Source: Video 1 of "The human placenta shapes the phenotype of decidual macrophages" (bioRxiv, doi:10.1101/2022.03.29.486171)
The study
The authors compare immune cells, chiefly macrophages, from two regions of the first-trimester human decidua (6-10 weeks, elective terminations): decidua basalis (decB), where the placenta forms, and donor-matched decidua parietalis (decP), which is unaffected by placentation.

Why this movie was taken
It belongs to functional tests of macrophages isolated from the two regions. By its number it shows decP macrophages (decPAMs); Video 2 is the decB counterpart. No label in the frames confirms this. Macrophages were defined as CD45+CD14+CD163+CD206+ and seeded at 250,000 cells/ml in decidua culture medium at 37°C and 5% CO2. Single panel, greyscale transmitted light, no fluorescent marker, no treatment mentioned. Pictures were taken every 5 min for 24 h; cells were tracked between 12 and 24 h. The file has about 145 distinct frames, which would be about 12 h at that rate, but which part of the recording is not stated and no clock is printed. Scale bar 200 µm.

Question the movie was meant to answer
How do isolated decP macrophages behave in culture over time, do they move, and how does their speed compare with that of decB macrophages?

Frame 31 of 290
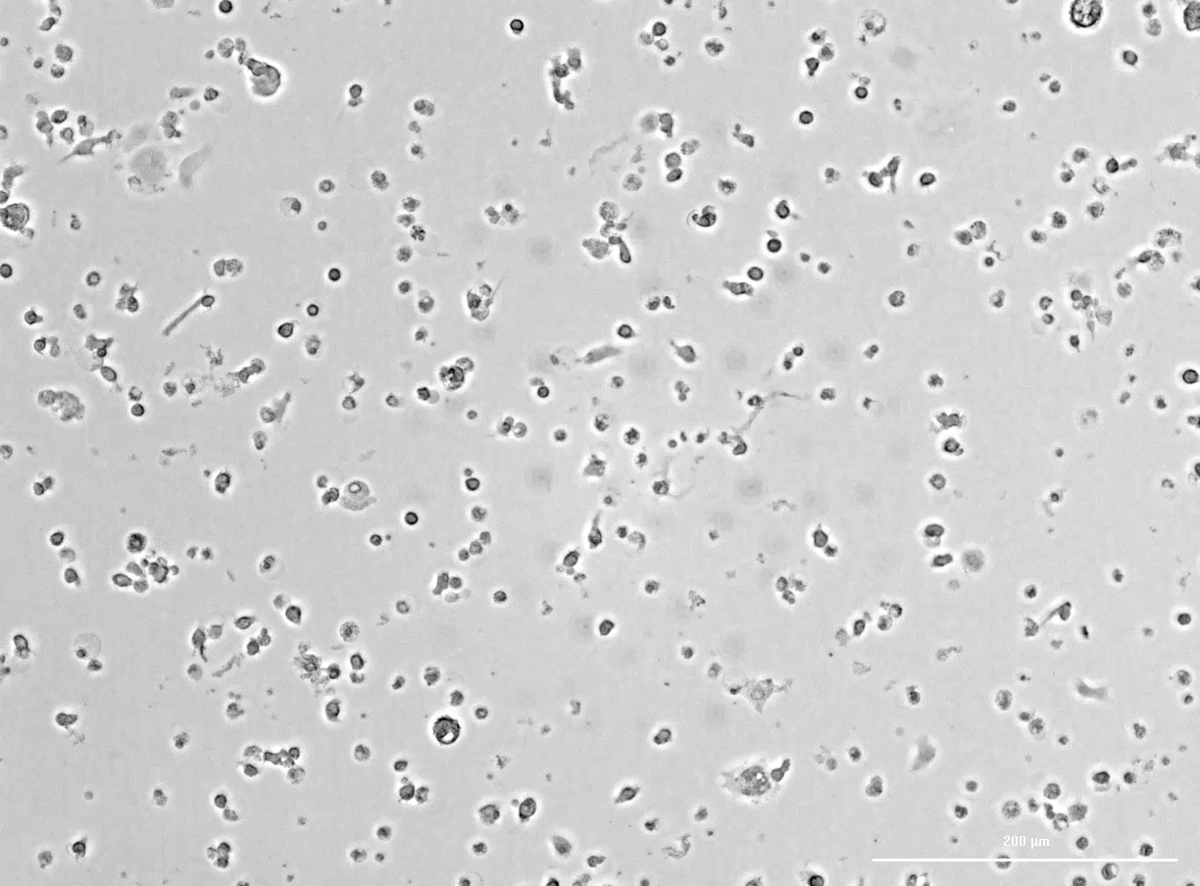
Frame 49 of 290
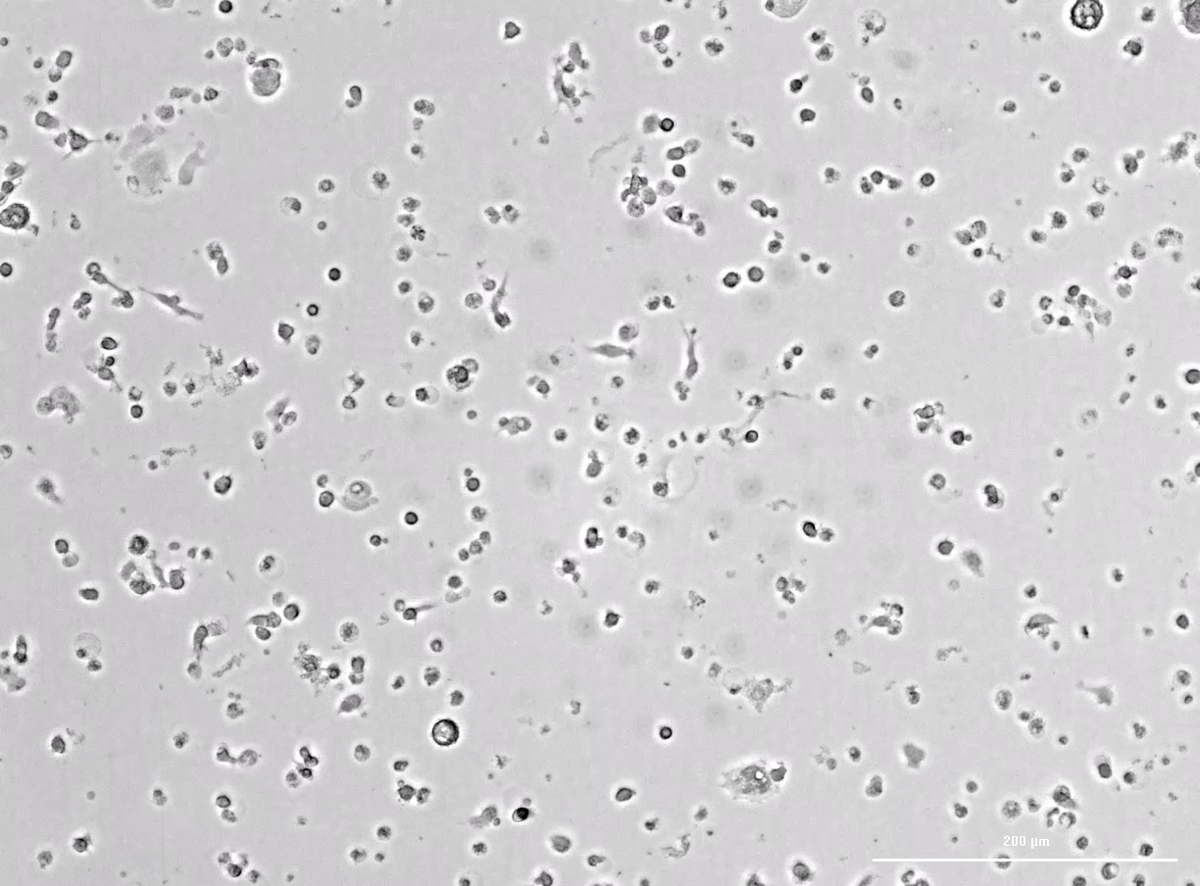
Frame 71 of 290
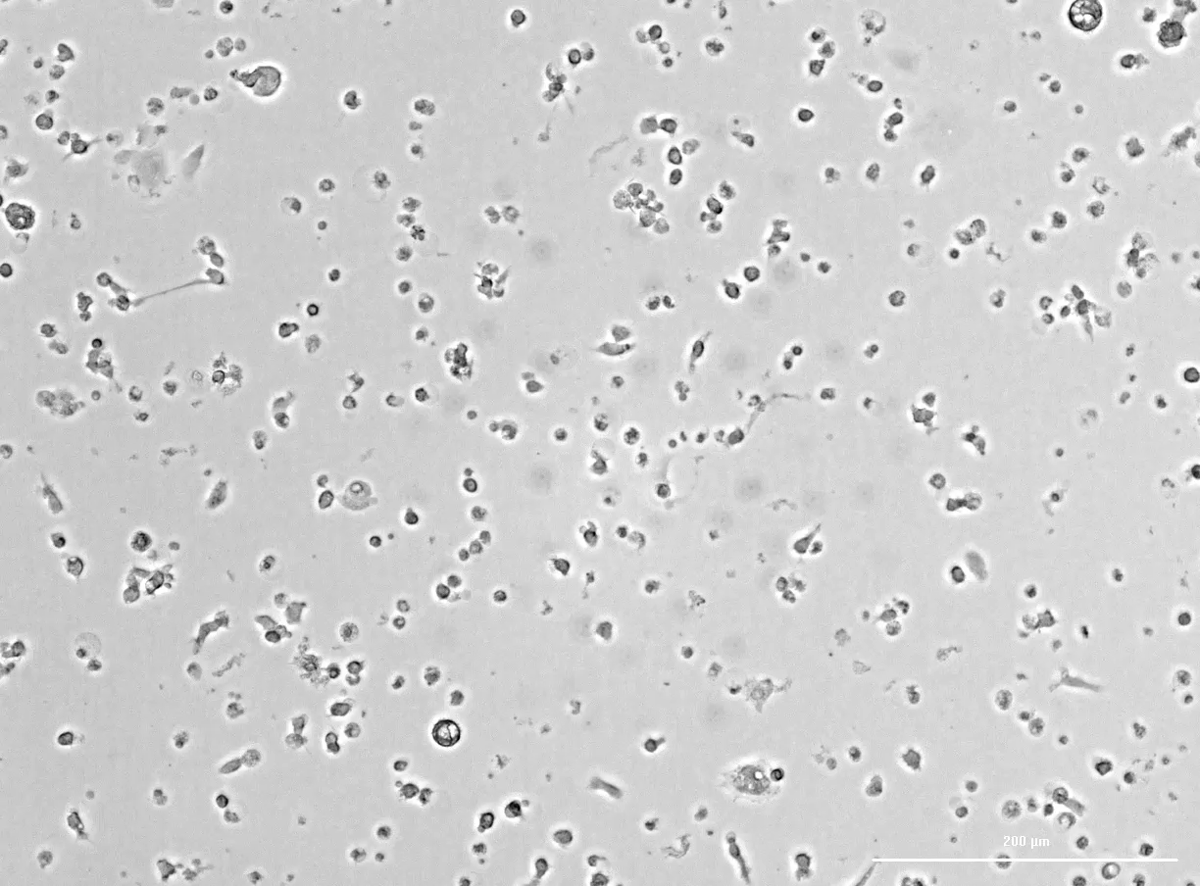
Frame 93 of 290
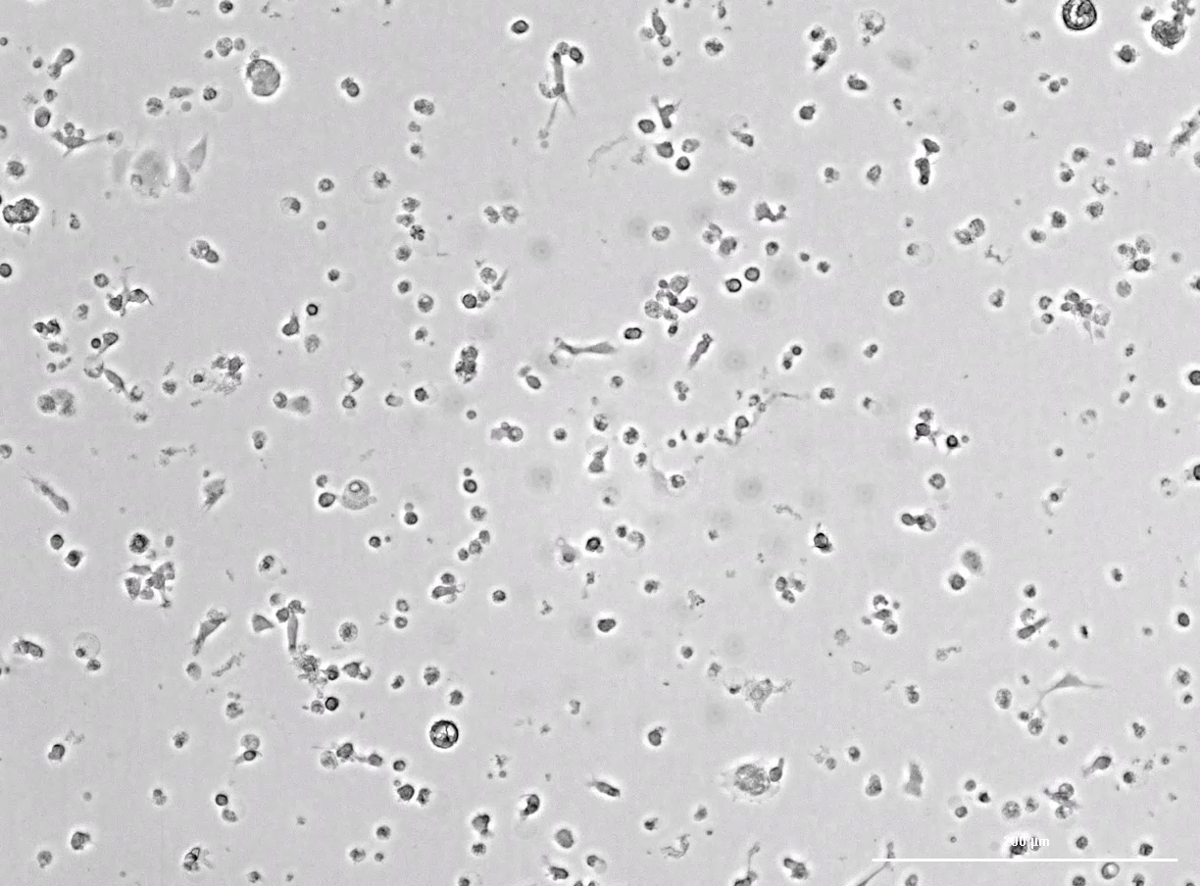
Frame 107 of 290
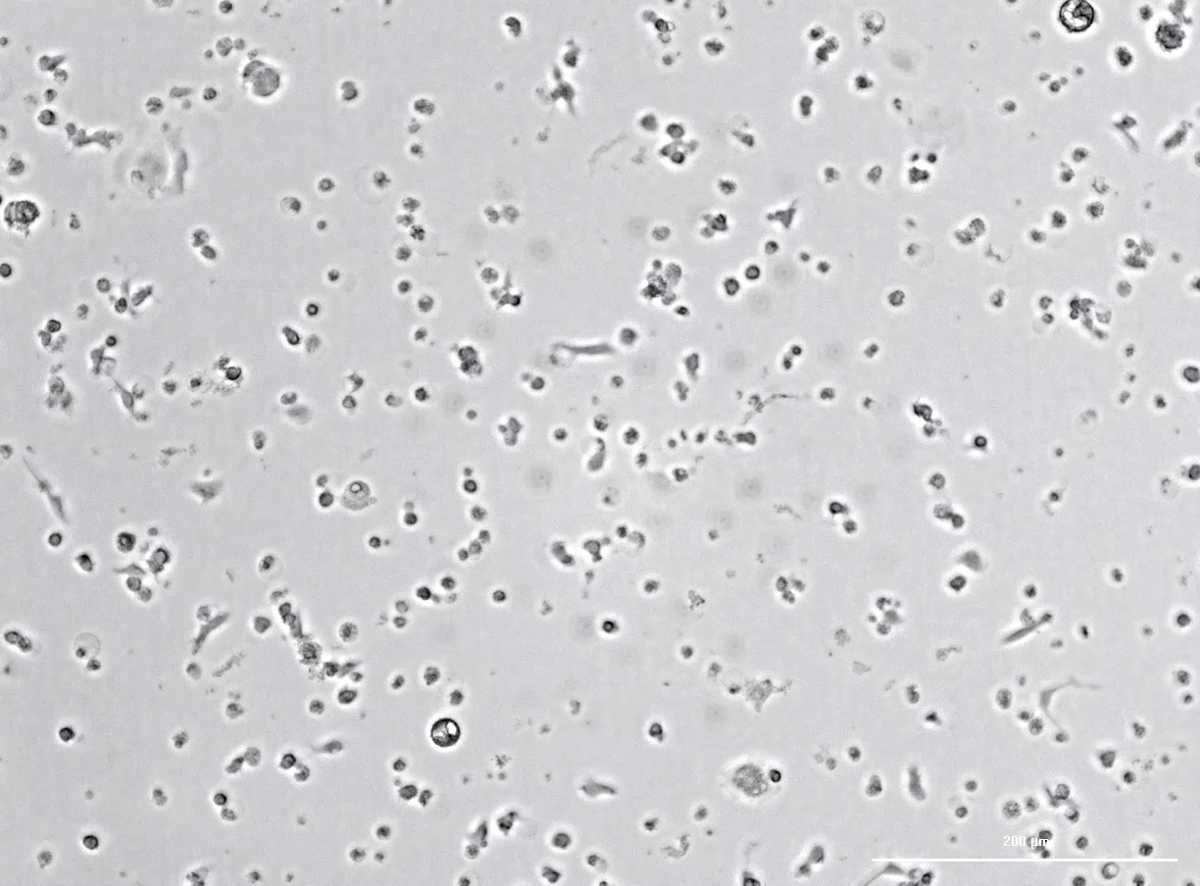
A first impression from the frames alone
A macrophage seems to keep the same small round companion for hours while wandering. Seen: a dark active cell with one much smaller round body touching or nearly touching it appears in this area in almost every sampled frame from 25 to about 190, probably to 215, about 7-8 h at 5 min per distinct picture. The pair wanders over tens of micrometres, changes sides, stretches apart and closes up, while round cells nearby stay fixed. The notes describe the first tow (frame 31) but not this persistence. Inference: it is the same pair throughout, because the sheets sample the movie sparsely. The partner could be a tethered dying cell that is not engulfed, a contaminating lymphocyte in a lasting contact, or a fragment or rear bleb of the macrophage. A bond lasting hours without uptake would be unexpected for a scavenger-type macrophage. It would also mean one mover is counted as two tracks.

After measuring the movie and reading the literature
One macrophage tows one round cell ten hours
In one culture movie, a wandering macrophage from the human womb lining drags the same small, round, passive body along for about ten hours without visibly swallowing it, and a second macrophage in the same field picks up another round body and carries it for about seven.

What cannot be tested comes first: the movie is unstained, so what the companion is, whether it is dead, and why it is not eaten stay open. I also did not count how many macrophages carry nothing. The claim rests on one fully tracked pair and one more followed by eye.

The first reader suspected from sparse stills that one macrophage keeps one small companion for hours. Every distinct picture confirms it and lengthens it. The two are together in frame 1 and in 125 of 125 pictures to frame 249, about 10.3 h at the stated rate. Their centres stay a median of 11.4 µm apart, at most 17.9, against at least 28.6 µm with time-shifted tracks, while the companion gets as far as 121 µm from its start. Identity is inferred at four moments of overlap.

The companion behaves as cargo. Its steps follow the macrophage's previous step (correlation 0.39, reverse 0.04; 95% interval of the difference 0.17-0.47), although most coupling is within the same 5-minute step (0.63). Its area hardly changes (53 to 48 µm², p=0.057). Bright gaps between the two in some pictures argue against a trailing part of the macrophage; necks in others keep that rival alive. In the second pair the body lay still before a macrophage reached it at frames 21-23 and carried it for about 7 h. It looks ragged later, but the footprint does not fall steadily, so nibbling is not shown. In Video 2 a clump and a group of cells stay with round bodies by eye; no single pair was tracked there.

The best reading is adhesion to a dying or arrested cell without whole-cell uptake. Dead cells were excluded at sorting, so death would have come later. A living rounded leukocyte remains a real rival.

The source paper uses the movies for speed (Fig. 5D-E) and measures uptake with 1 µm beads; it does not mention carried cells in what I read. The companion would score 19.5 nm/s unsmoothed but 13.6 smoothed, against a plotted mean of about 18, so a towed body could pass as a moving cell; whether one was tracked is unknown.

Nearest known: astrocytes that drag corpses toward themselves but do not migrate and do ingest them. Tethering without uptake is also known. What is left is a migrating human decidual macrophage towing one body for most of half a day, in two pairs of one field. Annexin V, CD3/CD56/CD14 and a membrane dye would settle the partner.

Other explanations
1) Living rounded companion (lymphocyte, NK cell, neutrophil or second macrophage) in a lasting contact: about 23%. For: constant size for 10 h, no break-up. Against: no independent motion seen, and it lags. Sort purity for this assay was not found in the passages read.
2) Rear bleb, fragment or uropod: about 5%. For: a neck in many pictures. Against: bright gaps, constant areas; the second pair's body pre-existed.
3) Different bodies exchanged: about 3%. Against: 125 of 125 pictures joined. For: four overlap moments (91-93, 145-147, 189, 237).
4) Internalised and only looking attached, as warned for astrocytes: about 3%. Against: distances up to 18 µm and thin necks.
5) Chance proximity, drift or repeats: about 1%. Against: time-shift null, drift about 1 px, duplicates removed.

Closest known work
All opened in passages only.
PMC3312890 (Loov 2012), the nearest: time-lapse of astrocytes adhering to dead cells and dragging them to the cell body. Same: corpses pulled by adhesion. Differs: astrocytes do not migrate and they ingest the corpses. Left as new: a migrating human decidual macrophage keeping one body outside for about 10 h (1 tracked pair, 1 more by eye).
PMC4669813 (Mer): tethering and engulfment of apoptotic cells are separable. Differs: no hours-long towing in passages read.
PMC9789999 (WDFY3): uptake impaired, binding intact; a knockout in mouse cells.
PMC12716991: nibbling rather than engulfing depends on target tension; mainly antibody-coated targets.
PMC13253326: contact-dependent sampling of living cells; pieces taken in minutes, no towing described there.
PMC7612538: motile fly macrophages take up corpses in about 5-7 min; cargo is internal.
PMC4895978: decidual macrophage-NK contacts matter; no imaging of contact duration in those passages.

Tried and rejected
An automatic tracker jumped to a resting cluster at about frame 13 and was discarded; hand marks checked by overlay replaced it. Drift, repeated frames and chance proximity were rejected. Shrinkage of the main companion was not clear (p=0.057), and steady shrinkage of the second pair was not shown. Dropped from the first version of this report: that carrying is common in both cultures, because no macrophages were counted. Not done: fraction of macrophages with cargo, tracking in Video 2, a systematic count of brief contacts, comparison between regions.

